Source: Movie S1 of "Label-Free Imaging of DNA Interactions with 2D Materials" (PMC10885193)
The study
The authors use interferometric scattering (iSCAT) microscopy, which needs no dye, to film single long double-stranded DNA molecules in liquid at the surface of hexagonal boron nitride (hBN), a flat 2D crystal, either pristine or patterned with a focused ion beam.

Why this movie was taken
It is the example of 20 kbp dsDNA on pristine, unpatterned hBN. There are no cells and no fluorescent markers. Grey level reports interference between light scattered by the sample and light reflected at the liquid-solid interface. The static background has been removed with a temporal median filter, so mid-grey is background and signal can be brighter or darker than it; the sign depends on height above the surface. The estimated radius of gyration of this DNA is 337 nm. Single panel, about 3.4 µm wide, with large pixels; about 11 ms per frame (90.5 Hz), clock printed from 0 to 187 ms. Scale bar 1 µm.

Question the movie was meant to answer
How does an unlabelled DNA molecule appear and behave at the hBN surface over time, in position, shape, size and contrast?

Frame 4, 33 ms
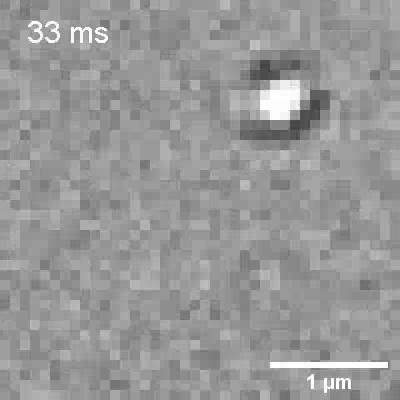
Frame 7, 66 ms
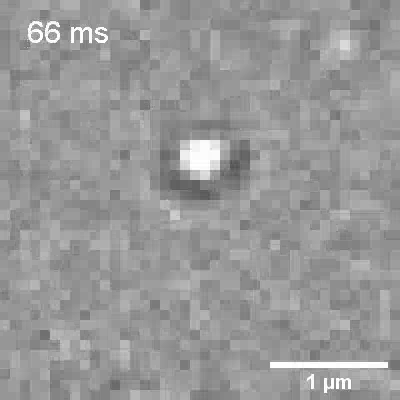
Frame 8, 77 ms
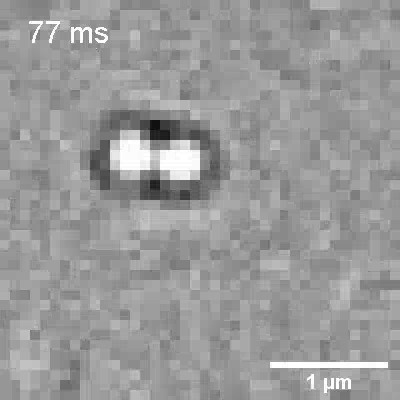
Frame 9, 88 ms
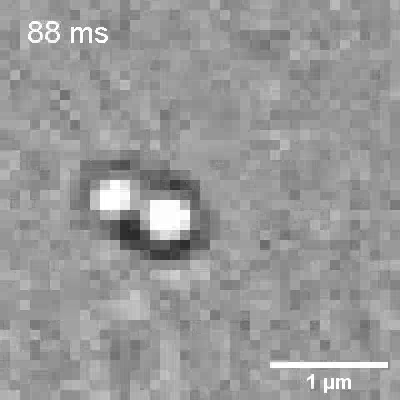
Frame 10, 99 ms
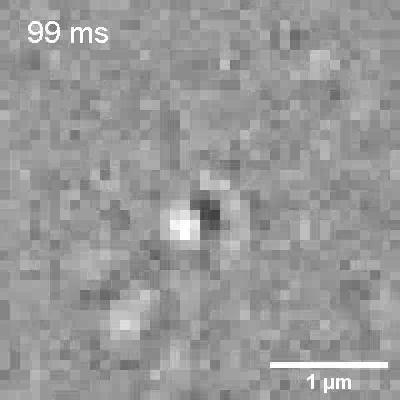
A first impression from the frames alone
The DNA stays bright in long runs, suggesting a preferred height above hBN rather than free vertical diffusion. Seen: the core is strongly bright at 22–44, 66–88 and 121–176 ms, the last run lasting six consecutive frames, while dark cores are brief (0, 55, 99, 110 ms). Established: interferometric contrast changes sign with height over roughly a hundred nanometres, and at about 1 µm²/s a coil should move about 0.15 µm vertically per frame, enough to scramble the sign. Inference: the chain may sit in a shallow near-surface layer where it still slides laterally, a mobile weakly adsorbed state rather than either sticking or free solution. Slower diffusion near a wall, focus-dependent bias toward bright contrast, or a displayed clip chosen for strong signal could also give this.

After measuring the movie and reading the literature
DNA near hBN looks bright more than dark
One unlabelled DNA molecule drifting over a boron nitride crystal shows a brighter than dark signal in 15 of 17 frames, and the same bias appears in the few molecules of two other movies, but dark patches are there too, the long bright run adds nothing beyond that bias, and a preferred height above the crystal remains untested.

A 20 kbp DNA coil is wider than the interference fringes that give it contrast, so its image should be a patchwork of bright and dark unless much of it sits at one height. The reader noticed that this molecule is mostly bright and proposed that it slides in a shallow layer on hBN.

What is seen: the brighter lobe wins in 15 of 17 frames of this one molecule. That survives equal clipping of both polarities, needed because the display runs from -0.03 to +0.02 and saturates bright cores. Bright frames are also the majority in 4 of 4 multi-frame tracks of the two other movies. All are example clips, and two molecules in Fig 1b are dark about as often as bright.

What failed: the long bright run. It appears in 68% of shuffles of the reader's own sequence, and none of the four other tracks has six bright centres in a row; the longest two change class in 12 of 16 and 13 of 18 frame pairs. The darkest pixels in the film lie in 'bright' frames 8, 13 and 14. One height for the whole molecule is unlikely.

What is untested: the cause. There is no height calibration, repulsive surface or unclipped multi-molecule data. A simplified chain simulation against a wall without attraction gives short visits, at most four frames, and about half bright; enough attraction gives long, bright visits. But no setting gave a long, mostly bright visit with a dark frame (0 of 540 chains), and at intermediate attraction focus chooses the sign. The model therefore favours some attraction without explaining the molecule. Strong signals vanish in salt, which agrees with attraction but says nothing about sign. Motion shows no clear slowing: apparent D is 1.9 um2/s in the late run, and steps on bare hBN are large in Fig S14.

The best reading, at about 0.45, is transient partial adsorption, with surface segments setting one sign and loops adding patches. Hand-set focus and chosen clips are close behind.

Much of this is already in the paper: contrast rises as molecules move along the surface, height can invert contrast, and DNA adsorbs, diffuses laterally and detaches. It takes absolute values and never counts signs. Its written filter would make display-bright a loss of light, the usual landing sign (inference). Short ssDNA is known to diffuse while bound to hBN. What remains new is a small, unexplained sign bias.

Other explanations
1. Selection plus focus: only molecules near focus give strong signals, focus was set by hand at flake edges, and the clips are chosen examples. FOR: Fig 1b shows many dark cores; simulated sign depends on focus; all bias data are example clips. AGAINST: same bias in three clips. About 0.3 as main cause.
2. Near-wall free diffusion with random interference. FOR: mixed signs, rapid shape changes, fast lateral motion. AGAINST: simulated visits of at most 4 frames against 17, and brightness near half; the model omits hydrodynamic slowing and true optics. About 0.15.
3. Strong form of the reader's claim, the whole chain held at one preferred height. FOR: bright bias. AGAINST: deep dark lobes in bright frames, reversals at 55 and 99-110 ms, frequent changes in S3 and S2. About 0.05.
4. Display artefact. FOR: real asymmetry, which exaggerates steadiness. AGAINST: bias survives symmetric clipping. About 0.05.

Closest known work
Nearest: PMC10885193 (source, opened): same molecule and same adsorb-slide-leave conclusion. What is left as new is only the unreported sign bias (5 of 5 tracks in example clips). PMC12177950 (opened in part): labelled short ssDNA diffuses while bound to hBN; fluorescence, slower motion, no height information. PMC7515692 (opened in passages): mass photometry of dsDNA, 1.22e-5 contrast per bp, frequent unbinding on untreated glass; short DNA, glass. PMC11544927 (opened in passages): iSCAT phase reports axial position of gold particles but is ambiguous beyond about a quarter wavelength; point particles, not coils. PMC5111053 (abstract opening only): simulated lateral diffusion of adsorbed polymers falls with attraction.

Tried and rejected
A check tracking let the scale bar into the mask; its positions, extents and D are discarded for a check. First chain simulation (second part of) was uncalibrated; discarded for checks. The run of six as evidence of memory: rejected by shuffling. Display asymmetry as cause: rejected by symmetric clipping. Lateral slowing as evidence of adsorption: not found. A simulated match to the whole behaviour: sought in 18 settings, none found. The a check sweep stopped at its time limit before finishing the -0.15 um focus settings. Treating detections as independent: replaced by per-track counts.

